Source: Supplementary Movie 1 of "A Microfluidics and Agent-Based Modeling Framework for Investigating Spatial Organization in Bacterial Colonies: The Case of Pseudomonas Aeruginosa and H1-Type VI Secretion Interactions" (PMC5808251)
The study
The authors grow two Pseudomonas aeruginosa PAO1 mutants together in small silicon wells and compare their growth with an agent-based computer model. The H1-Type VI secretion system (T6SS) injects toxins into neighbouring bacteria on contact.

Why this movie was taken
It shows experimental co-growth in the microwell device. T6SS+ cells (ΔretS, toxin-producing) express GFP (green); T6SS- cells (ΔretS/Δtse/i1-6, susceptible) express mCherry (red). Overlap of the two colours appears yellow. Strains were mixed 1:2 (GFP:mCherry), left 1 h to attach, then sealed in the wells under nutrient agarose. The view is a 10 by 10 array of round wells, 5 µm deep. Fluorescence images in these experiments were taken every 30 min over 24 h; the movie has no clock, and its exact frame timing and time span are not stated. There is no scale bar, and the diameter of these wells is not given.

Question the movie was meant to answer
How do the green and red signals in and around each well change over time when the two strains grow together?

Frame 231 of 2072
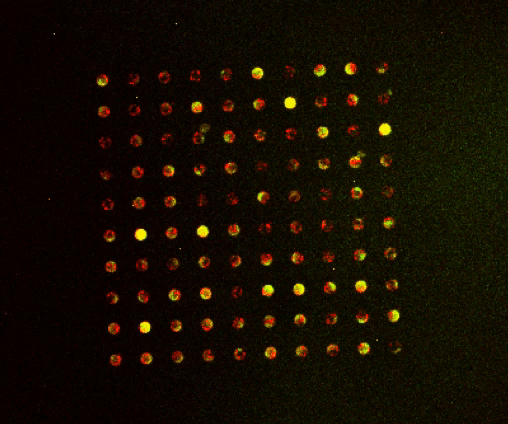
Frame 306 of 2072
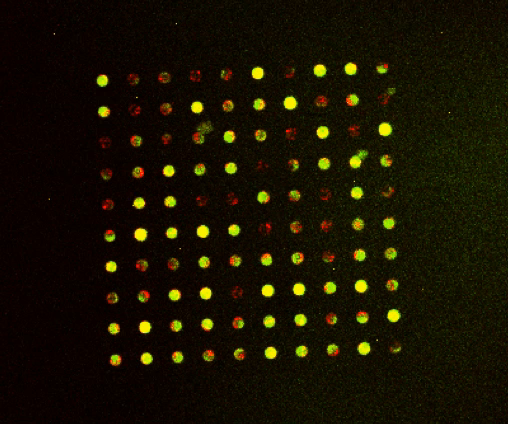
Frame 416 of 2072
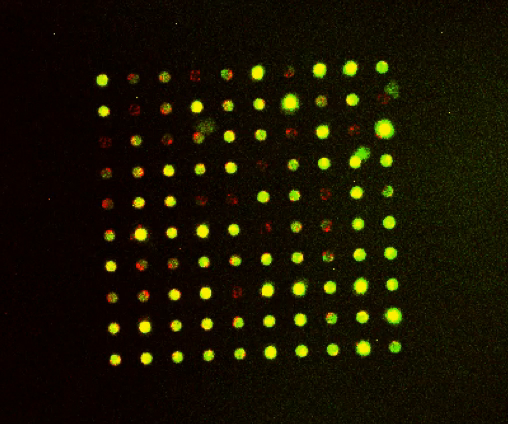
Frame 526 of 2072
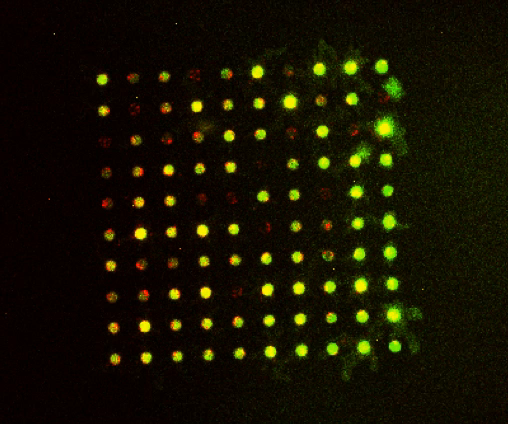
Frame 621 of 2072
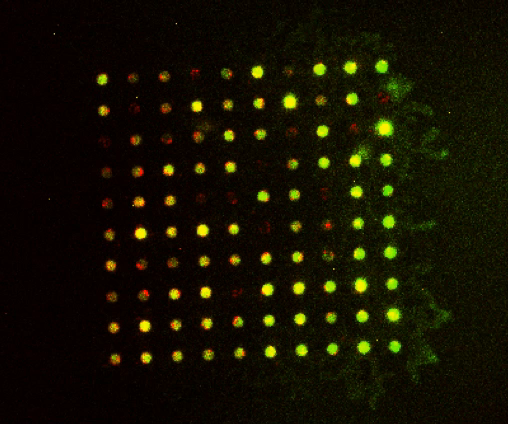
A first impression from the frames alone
Attackers from separate wells leave their rims almost together, as if by a shared trigger. GFP halos around wells far apart on three sides become ragged by 506 and send out fingers by about 526, within one or two distinct images. These wells filled at different times, so purely local crowding should have staggered the escapes. The halos thin as the fingers appear, which means cells relocate. P. aeruginosa can disperse in response to nutrient or oxygen loss, but ΔretS cells are known as sessile. A shared trigger is inference: starvation, a diffusible signal, or agarose lifting and opening a liquid film would all fit.

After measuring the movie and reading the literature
Fuller wells overflow first; later fingers bunch together
In one movie of 100 tiny wells, the twelve early-filling wells with a clear halo spilled bacteria over their rims roughly in the order they filled, so no common signal is needed for that step, but later wells and the long outward fingers bunch together in time for reasons the movie cannot settle.

The decisive tests of cause (beads, a monitored seal, finer sampling, motility mutants, a replicate) cannot be run here, and one test went against my first reading: among ten late-filling wells, the outline turns ragged at images 10.8-11.7 regardless of when each filled (rho -0.15). My claim is therefore confined to the 12 early-filling wells with a clear halo.

The movie is a screen recording of 18 images scrubbed back and forth; the finding spans three of them. The spill is real: halos become ragged and fingers move outward over images 11-17, without matching drift or movement of the clearest specks.

A single trigger opening every rim should erase the order of filling. In the early 12 the order persists. Halo rise follows filling (rho 0.94), and raggedness, which round glare cannot create, follows it more loosely (rho 0.71, images 8.4-10.2). Over all 22 halo wells used, the halo link survives control for column, halo size and earliest neighbour (partial rho 0.94-0.97). Fast fillers are also likelier to spill: 16 of 17 filled by image 5.05 show a background-corrected halo, against 4 of 20 filled at 5.05-6. Hence filling matters but is not sufficient.

Evidence the other way stays on the table. The three wells the reader named turn ragged within 0.4 image of each other. Far fingers cluster at image 12.4, SD 0.6, with little dependence on fill or rim age. Wells with little or no halo stop brightening over images 7-10, then fade, and background drops 14% between images 10 and 11. A shared cue, a fluid film, or fingers arriving from neighbours would all fit. Glare may supply part of the smooth halos, because peak ring-to-core ratios barely exceed those before saturation. The apparent right-hand preference is partly illumination.

Raft-like spreading between gel and a hard surface is known in P. aeruginosa (PMC5253354); applying it here rests on shape. Raised c-di-GMP in retS mutants (PMC4248864) does not prove immobility.

The source paper already says T6SS+ cells sometimes leave wells, citing this movie. None of its figures or supplements plots escape timing. The other movie is a simulation.

Verdict: escape is already reported, and first overflow in 12 wells needs no shared trigger. The later bunching is seen but unexplained, with a shared cue or film as sole licence at about 0.18.

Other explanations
(a) Shared cue (starvation, oxygen, diffusible signal) for the late rims and far fingers. FOR: late raggedness 10.8-11.7 regardless of fill; far fingers 12.4 +/- 0.6; 39 wells with little or no halo stay flat over images 7-10, then fall. AGAINST: early rims are staggered; no chemistry, oxygen or mutant measured; seven earliest wedges span too little to test. About 0.25. (b) Agarose lifting or a liquid film. FOR: chip-wide background falls 14% between images 10 and 11 and non-escaping cores fall 11-13%. AGAINST: the clearest specks do not move; fingers advance over several images. No beads or gap measurement, so not excluded. About 0.2. (c) Neighbours' fingers reaching late wells. FOR: late slope 0.23 and no raggedness-fill relation, pitch 31 px. AGAINST: halo half-rise is unrelated to the earliest neighbour's fill (rho 0.17). About 0.35 as a main contributor to bunching. (d) Optical: glare, saturation, illumination. FOR: peak ring/core barely above the upper unsaturated range; shift at image 3 and sloping light. AGAINST: raggedness and moving fingers. About 0.4 as a contributor to smooth halos, under 0.05 for fingers. The contributions can overlap.

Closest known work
Nearest: PMC5808251 (source, opened): same movie, already reports escape of T6SS+ cells. Left as new: only its timing, namely order of filling in 12 wells and bunching afterwards. PMC5253354 (opened, passages): P. aeruginosa biofilms between nutrient gel and an abiotic surface expand by twitching with leading rafts; same kind of pattern, but different device and no ΔretS wells. PMC4859483 (opened, passages): earlier microwell platform; P. aeruginosa trapped under agar, signal stable at least 40 h, stray cells typically non-motile; no overflow described. PMC10617509 (opened, passages): starvation and respiratory arrest as dispersal triggers, not in wells. PMC4248864 (opened, passages): retS mutant has raised c-di-GMP and hyperbiofilm; passages do not test spreading from wells. PMC10259483 (opened, passages): substrate rigidity changes twitching and microcolony shape. PMC4208374 (abstract only): E. coli microcolonies under agarose move from planar to bulk growth.

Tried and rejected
Background-noise fingerprinting failed to separate time points; frame differences used. Ring thresholds without light correction gave false onsets at image 4. Outward-reach measure gave spurious hits; wedges used. Red signal in fingers (3.9-14.5 against control -1.4 to -4.2) was not used to claim that mCherry cells escape: bleed-through cannot be excluded, and escape cannot be claimed as GFP-only either. Growth per image (1.6-fold) was not used as a clock because display brightness shifts. Against my reading: late raggedness rho -0.15; late halo slope 0.23; early raggedness only rho 0.71; named wells within 0.4 image; 16 of 20 wells filled at 5.05-6 show no halo; seven earliest wedges give far-versus-rim rho -0.47, p=0.28. Could not be run: beads, gap monitoring, finer sampling, pilA/fliC mutants, raw stack, replicate.

